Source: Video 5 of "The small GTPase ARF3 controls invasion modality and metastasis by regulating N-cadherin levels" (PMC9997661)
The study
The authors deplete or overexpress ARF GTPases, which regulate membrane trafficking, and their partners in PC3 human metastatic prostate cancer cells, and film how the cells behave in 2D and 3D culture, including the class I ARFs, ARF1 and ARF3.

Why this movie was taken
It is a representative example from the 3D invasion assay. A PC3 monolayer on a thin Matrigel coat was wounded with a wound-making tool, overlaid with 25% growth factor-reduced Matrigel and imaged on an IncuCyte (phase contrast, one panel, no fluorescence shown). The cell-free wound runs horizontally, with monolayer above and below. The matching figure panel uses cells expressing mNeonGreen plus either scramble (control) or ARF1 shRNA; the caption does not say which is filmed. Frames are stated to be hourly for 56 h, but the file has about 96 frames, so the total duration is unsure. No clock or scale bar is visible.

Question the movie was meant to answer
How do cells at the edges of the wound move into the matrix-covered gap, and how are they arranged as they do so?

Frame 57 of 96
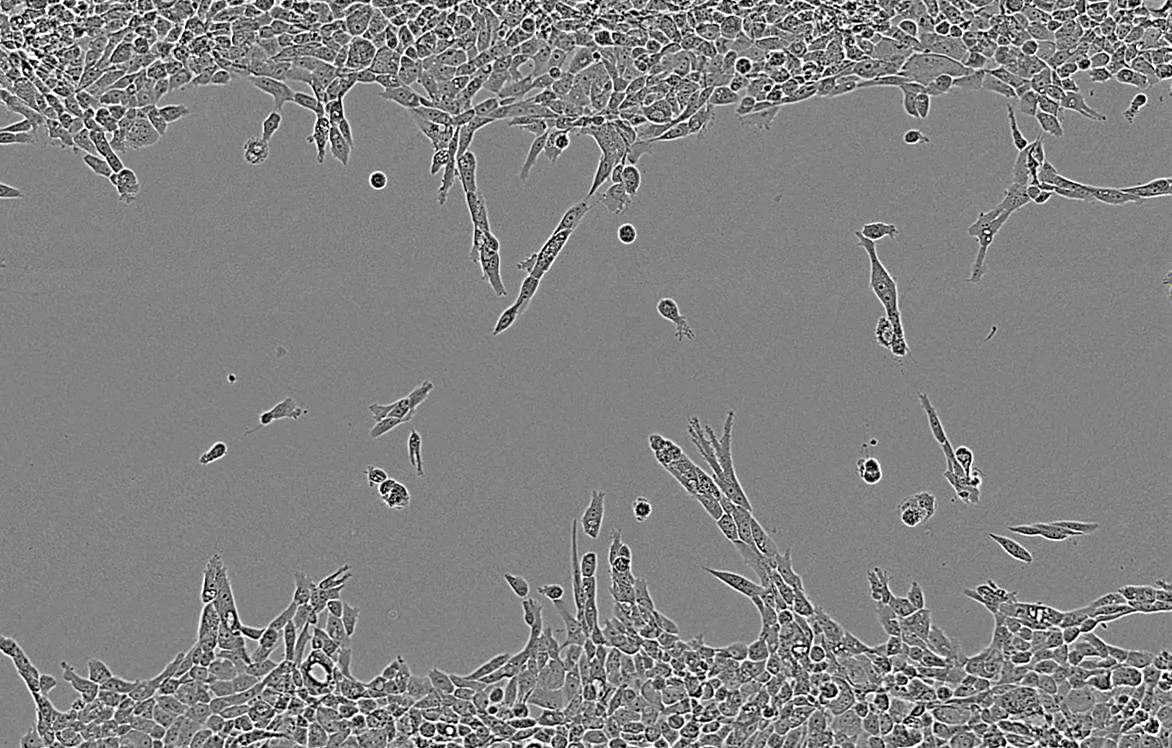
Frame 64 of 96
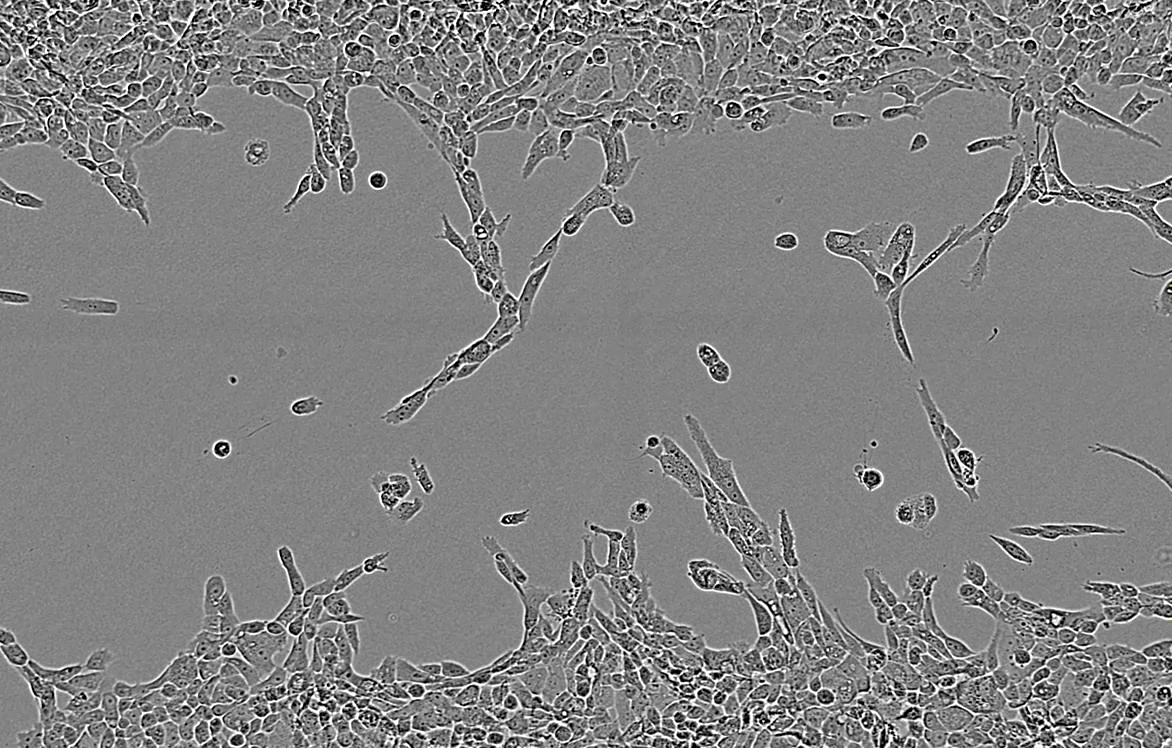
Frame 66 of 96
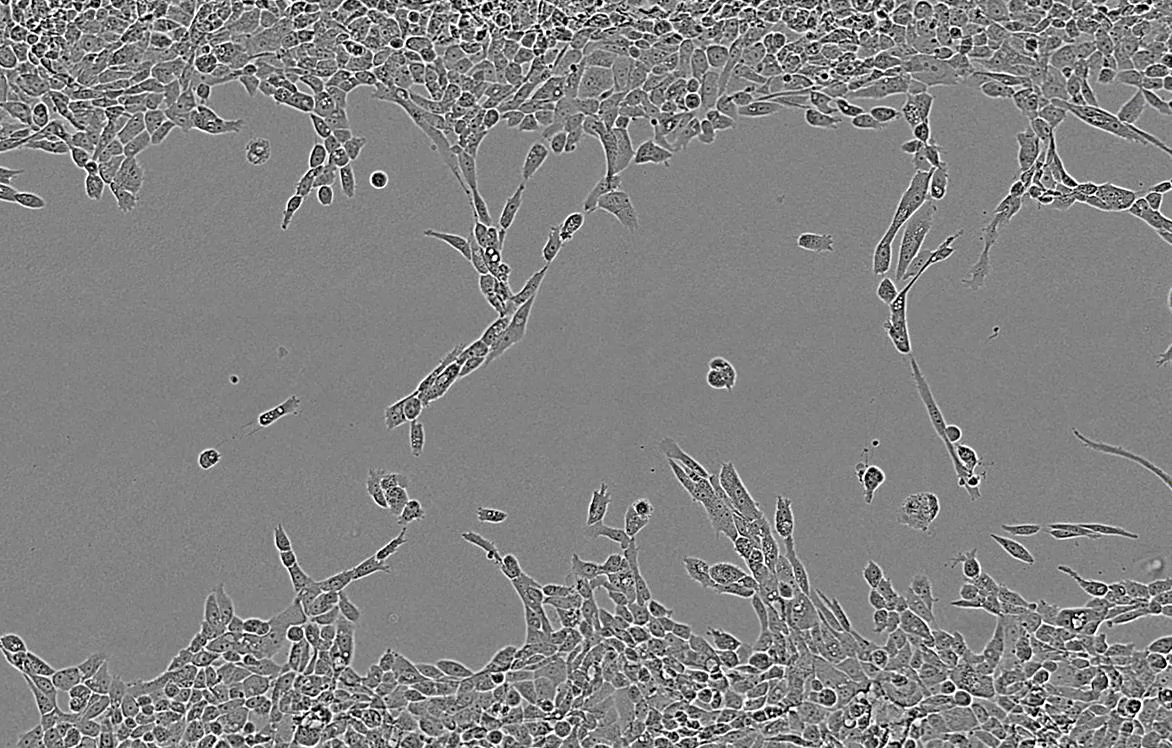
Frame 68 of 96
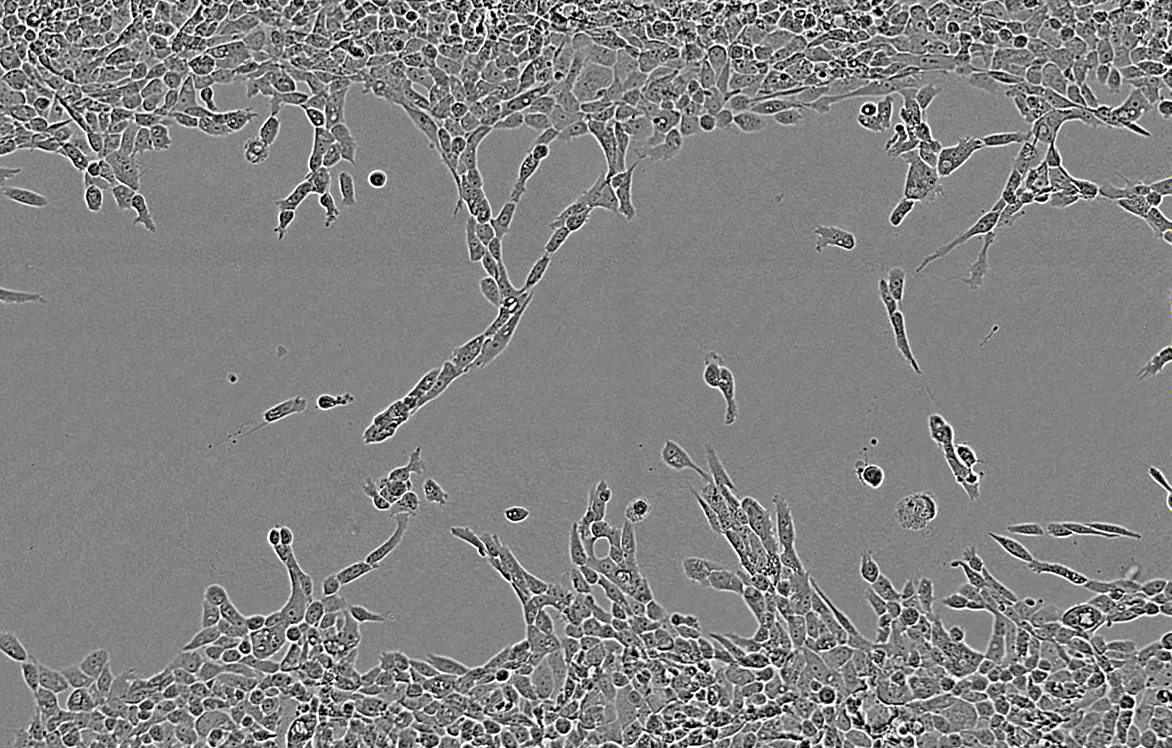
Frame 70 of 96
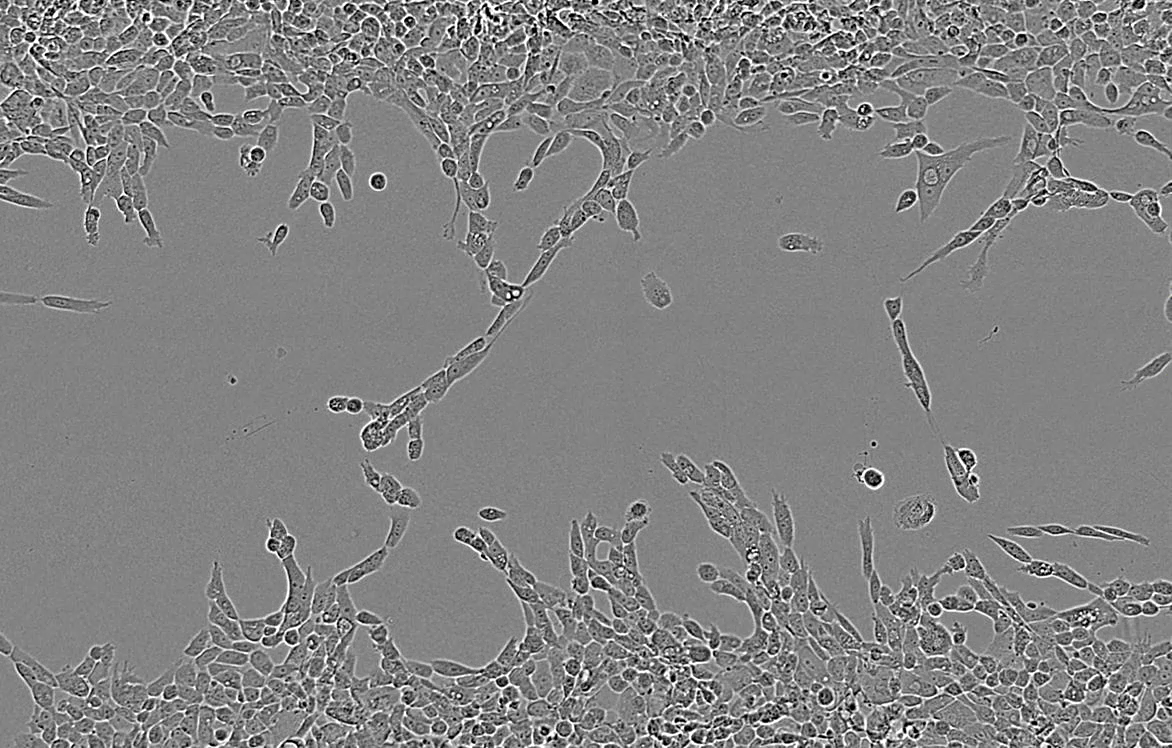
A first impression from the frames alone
A trail terminus where successive cells stop and round up. Seen: an original stray occupies this area through the first half. Around frames 60-66 a round cell sits near the trail's far end. After the cells there have joined the trunk, the trunk's arm stretches back to about the same place (frame 74), a single cell travels there and rounds (frame 79), and a three-cell file reaches it and its leader rounds (frames 84-88). A round cell is still there at frame 96. Inference: this looks like the closed end of a matrix tunnel or adhesive trail, where the guidance or grip runs out. The notes report trail following but not a shared stopping place. Rounding for division is an alternative, but no division was seen there.

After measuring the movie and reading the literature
Sister cells shuttle along one short track
Two sister cancer cells stranded in a wound ran back and forth for about two days on one short visible line in the gel, and cells that came later reused that line, but a special spot where cells stop and round up is not shown.

The tests the claim needed came out mixed, so the limits come first. A common stopping place needs most later visitors to halt at one point: after the daughters left, only 2 of 4 visits reached the old end zone. A rounding place needs rounding to be special there: cells also rounded at the other end, beside the trunk and mid-track, and only 1 of 17 early left turns had a clearly round cell. The leader round at 85-96 is probably the cell that was round at 79-81, so 'successive cells' is mostly one or two cells. The first reader's interpretation is not supported; round cells near the end are confirmed.

What stands is one line with an earlier history. The stray divided at frames 9-10. Its daughters then ran up and down a short line: 39 of 45 possible reversals between frames 10 and 56, step autocorrelation -0.83, against 29.8 in shuffled order (p=0.0008). Five other objects measured the same way did not do this (19-31 reversals of 40-45, with smaller steps). Registration jitter can make a still object alternate slightly, but by about 5 px rather than 19. Hourly frames may alias the period. Paired traces and debris mark the line when no cell is on it (69-72). After 72, cells came back out along it; one stayed round near the end for 12 hourly frames without dividing, and another slid past it and turned back.

Why they reverse is untested. Footprint-bounded motion predicts an edge pushed outward. Across frames 13-66 left turns did drift outward, but in the clean shuttling window the trend is borderline for the tip (p=0.045, n=17), not significant for the centroid (p=0.12), and not significant on the right. A groove, a tunnel or an intrinsic two-cell rhythm remain possible. No second case was found: a neighbouring corridor that looked similar fails the test, and two other movies, viewed by eye, gave none.

The source figures showing the invasion assay (3, 4, 5, 7; also S3, S4) show chains, sheets and wound density only; text and review history add nothing on this. Methods give hourly imaging for 4-6 days, so the film is probably 96 h.

The nearest opened paper is PMC8257581, where cells on printed lines oscillate within their own footprint. What is left as new is the setting: one PC3 sister pair under Matrigel whose line was reused by later cells.

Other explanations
1) Closed tunnel end that makes cells round (first reader). For: parallel traces; leader round 85-96. Against: 1 of 17 early turns there clearly round, rounding at other places, 2 of 4 later visits short. 0.12.
2) Rounding belongs to particular cells or to being alone. For: founder mostly round when single (1-9); daughters round at both ends when apart (59-67); one leader may explain 79-81 and 85-96. Against: leader is round while touching a follower. 0.5.
3) Death or detachment of the leader. For: dark, compact, 12 frames. Against: still shows small processes at 91-92. 0.25.
4) Mitosis. For: founder did round and divide at 9-10. Against: leader round 12 hourly frames without dividing; daughters stay two through 56-68. Below 0.05 for 85-96; brief rounding at 79-80 not fully excluded.
5) Pre-existing groove or gel line. For: straight track, no 3D data. Against: none visible before use. 0.25.
6) Intrinsic two-cell oscillation needing no footprint. For: regular period, weak growth of span. Against: does not explain later reuse of the line. 0.3 for the timing.
7) Jitter or interleaved frames. Five control objects show much smaller steps. Below 0.02.

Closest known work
PMC8257581 (opened in passages): isolated MDCK and Caco2 cells on printed 1D fibronectin lines oscillate between 'virtual reflecting walls' that slowly move apart, attributed to a footprint; ground conditioned by earlier cells changes later cells' motion; RPE1 cells oscillate without growing amplitude. SAME: regular reversal on a line, later cells affected by earlier ground. DIFFERENT: here PC3 daughters (not isolated cells), Matrigel, no printed line, weak growth of span, footprint not tested. Left as new: only the setting, and one example of invading-chain cells entering a stray's track. 
PMC9110550, PMC10729874, PMC8115695: abstracts only, on prefabricated collagen channels or tracks and back-and-forth motion in organoid branches. Five further searches that bear on this, and a check, gave nothing closer.

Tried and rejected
A shared stopping limit (2 of 4 visits). A steadily outward edge as firm evidence of a footprint (a check weak). The vertical corridor as a second shuttler (fails) and the horizontal file (22 of 45). Mitosis for 85-96. A fixed end: tip extremes shift by about 45 px but extremes grow by chance. Formal enrichment of rounding at the end was not computed: the gap-wide detector misses touching cells. Cannot be run here: 3D view of the line, faster imaging, matrix staining, ablation.

